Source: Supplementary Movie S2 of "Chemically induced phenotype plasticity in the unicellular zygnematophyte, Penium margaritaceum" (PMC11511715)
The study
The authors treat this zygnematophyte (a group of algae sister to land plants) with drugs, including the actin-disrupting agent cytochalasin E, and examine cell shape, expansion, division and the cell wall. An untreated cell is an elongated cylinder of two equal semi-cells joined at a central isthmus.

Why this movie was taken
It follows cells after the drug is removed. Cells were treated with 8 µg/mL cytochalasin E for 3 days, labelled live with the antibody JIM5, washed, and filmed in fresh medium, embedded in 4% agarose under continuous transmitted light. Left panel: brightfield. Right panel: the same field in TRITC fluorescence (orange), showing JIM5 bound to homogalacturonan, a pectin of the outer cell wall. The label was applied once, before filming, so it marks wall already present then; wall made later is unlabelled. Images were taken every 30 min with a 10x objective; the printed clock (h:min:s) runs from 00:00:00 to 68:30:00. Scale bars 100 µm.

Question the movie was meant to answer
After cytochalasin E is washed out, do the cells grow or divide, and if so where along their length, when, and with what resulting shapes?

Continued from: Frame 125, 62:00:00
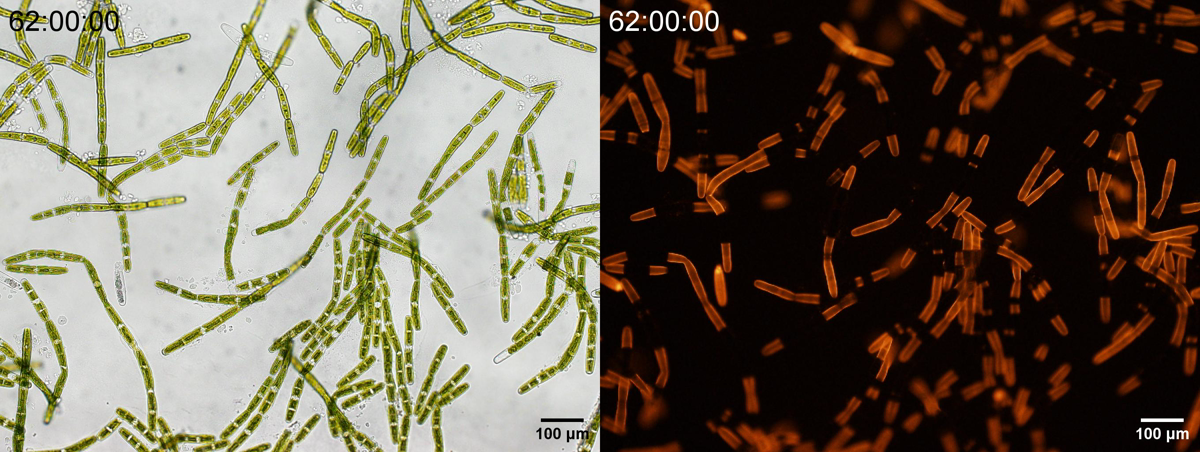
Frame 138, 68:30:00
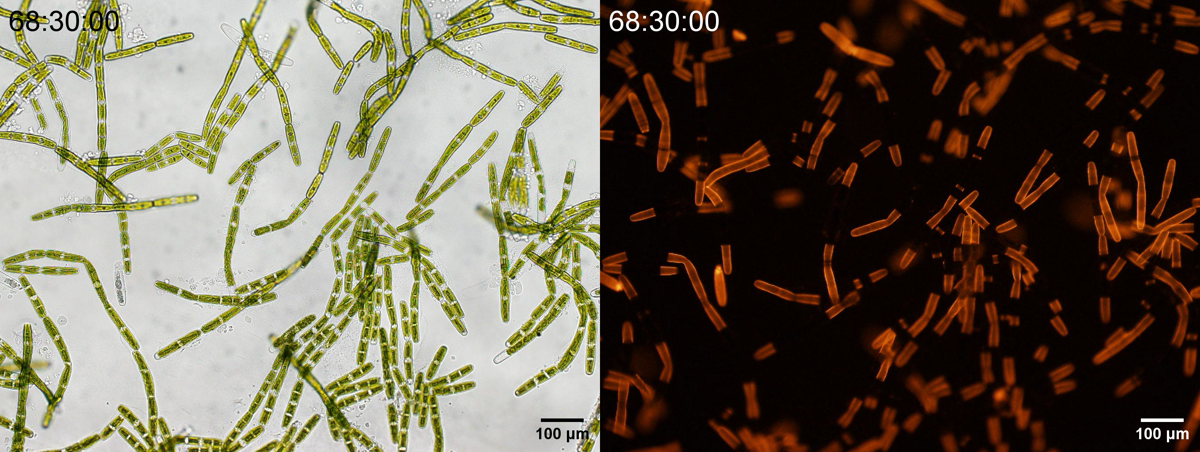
The *Penium* cells show completed division most plainly in motion: former end-to-end sisters slide the length of each other. In the bent two-zone cell, two JIM5-labelled collars lying side by side at 63:00 move apart in opposite directions, ending roughly 90-100 µm apart by 68:30. One closes on a labelled pole that stays put. A continuous cylinder could not shorten this way, and brightfield shows two separate cells lying alongside each other, each lengthening past its sister. The relative motion, about 16 µm per hour, is what two cells each growing near 8 µm per hour in opposite directions would give, although release of built-up compression may contribute.

Elsewhere, a bundle buckles into a zigzag, most clearly by 66:30, with short round-ended cells shifted sideways at their joints. The joints fold rather than bend, as expected of divided cells that are still crowded together and elongating.

By the end, recovered cells have inserted repeated rings of new wall, divided within it, and built near-normal cylinders. Some rings of the second round still hold only a clear gap and no pinch, so growth is ahead of division there. Old bends survive in labelled wall, and some long cells still barely grow, so recovery is substantial but incomplete.

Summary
*Penium* cells lengthen by secreting new wall at narrow rings, and the stiff, calcium-linked homogalacturonan lattice is displaced as intact cylinders. JIM5 marked only wall present before filming, so unlabelled gaps record growth after washout. At the start many cells are long, narrowed or bent at mid-length; the companion movie of cells kept in the drug shows such shapes arising by growth without separation. No growth was resolvable at first. From about 03:30, narrow rings widened at about 3-6 µm per hour, reaching 25-35 µm by 09:30 in the faster cells, with poles staying labelled. Cells then divided in the middle of the new wall: brightfield shows a notch and then two rounded ends from 08:30-09:30 in one cell, at 11:00-12:30 in several others, and at about 19:30-22:30 in slower ones. Rings stopped widening as this happened. A second group started by 17:00-18:30. From about 27:30, and widely from 33:30-36:00, further rings opened just inside the old-new wall border of the daughters, leaving thin labelled collars; this recurred through 62:00. Sisters, at first end to end, overlapped by 39:30 at one site and slid past each other after 48:30 at another, and crowded filaments buckled. New segments were near-normal cylinders, while old bends and constrictions persisted. Actin recovery probably restored secretion and cytokinesis, but actin was not imaged. Some cells barely grew.

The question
The movie answers this clearly. Many cells resume both growth and division. Growth occurs at discrete internal rings, not at the poles: gaps absent or hairline at 00:00 are obvious by 09:30 and 18:30, often as a pair on either side of an old bend or constriction, and later beside earlier new wall (39:30, 52:30). Division falls within the unlabelled ring, usually as its widening ends at roughly 35-75 µm; the first are complete by 09:30 and most early starters divide by 12:30. A second division is seen within a second-round ring between 55:30 and 62:00. Daughters are short, straight, round-ended cells where made of new wall, but inherited bends remain in old wall. The cross wall itself is below resolution; division is read from the pinch, the paired rounded ends and the later sliding. The drug-failed sites at old bends and constrictions stay closed in the cells followed.

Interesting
1. Later growth zones repeatedly leave a thin labelled collar beside the old-new border, near the junction of each daughter's old and new halves. Cells may read a wall or cortical landmark there. I am confident of the pattern, not the mechanism. Pulse-label wall in two colours while imaging microtubules, actin and nuclei, then perturb each cytoskeleton.

2. Bent or constricted cells grow at two zones, one on each side of a closed deformity, and the zones start, stop and divide nearly together. The companion movie supports a failed division under the drug, leaving two linked units. I am confident of the coordination, but whether the units share cytoplasm is unknown. Count nuclei, stain for septa, and laser-ablate one half to see whether the other continues.

3. Rings widen faster in the last hour before they stop (8-14 µm against 4-6 µm per hour), as the daughters' ends round up. Turgor inflating the new end walls is a likely cause, but late secretion could do it too. Change the osmolarity just before cytokinesis and image faster.

4. Cells restart many hours apart, rest about 22-25 hours between rounds, and some long ones hardly grow. Cell-cycle stage at washout, residual drug or damage could explain this. Asynchrony is clear; its cause is unknown. Synchronize cells before treatment, compare drug-free controls in agarose, and track actin recovery and viability.

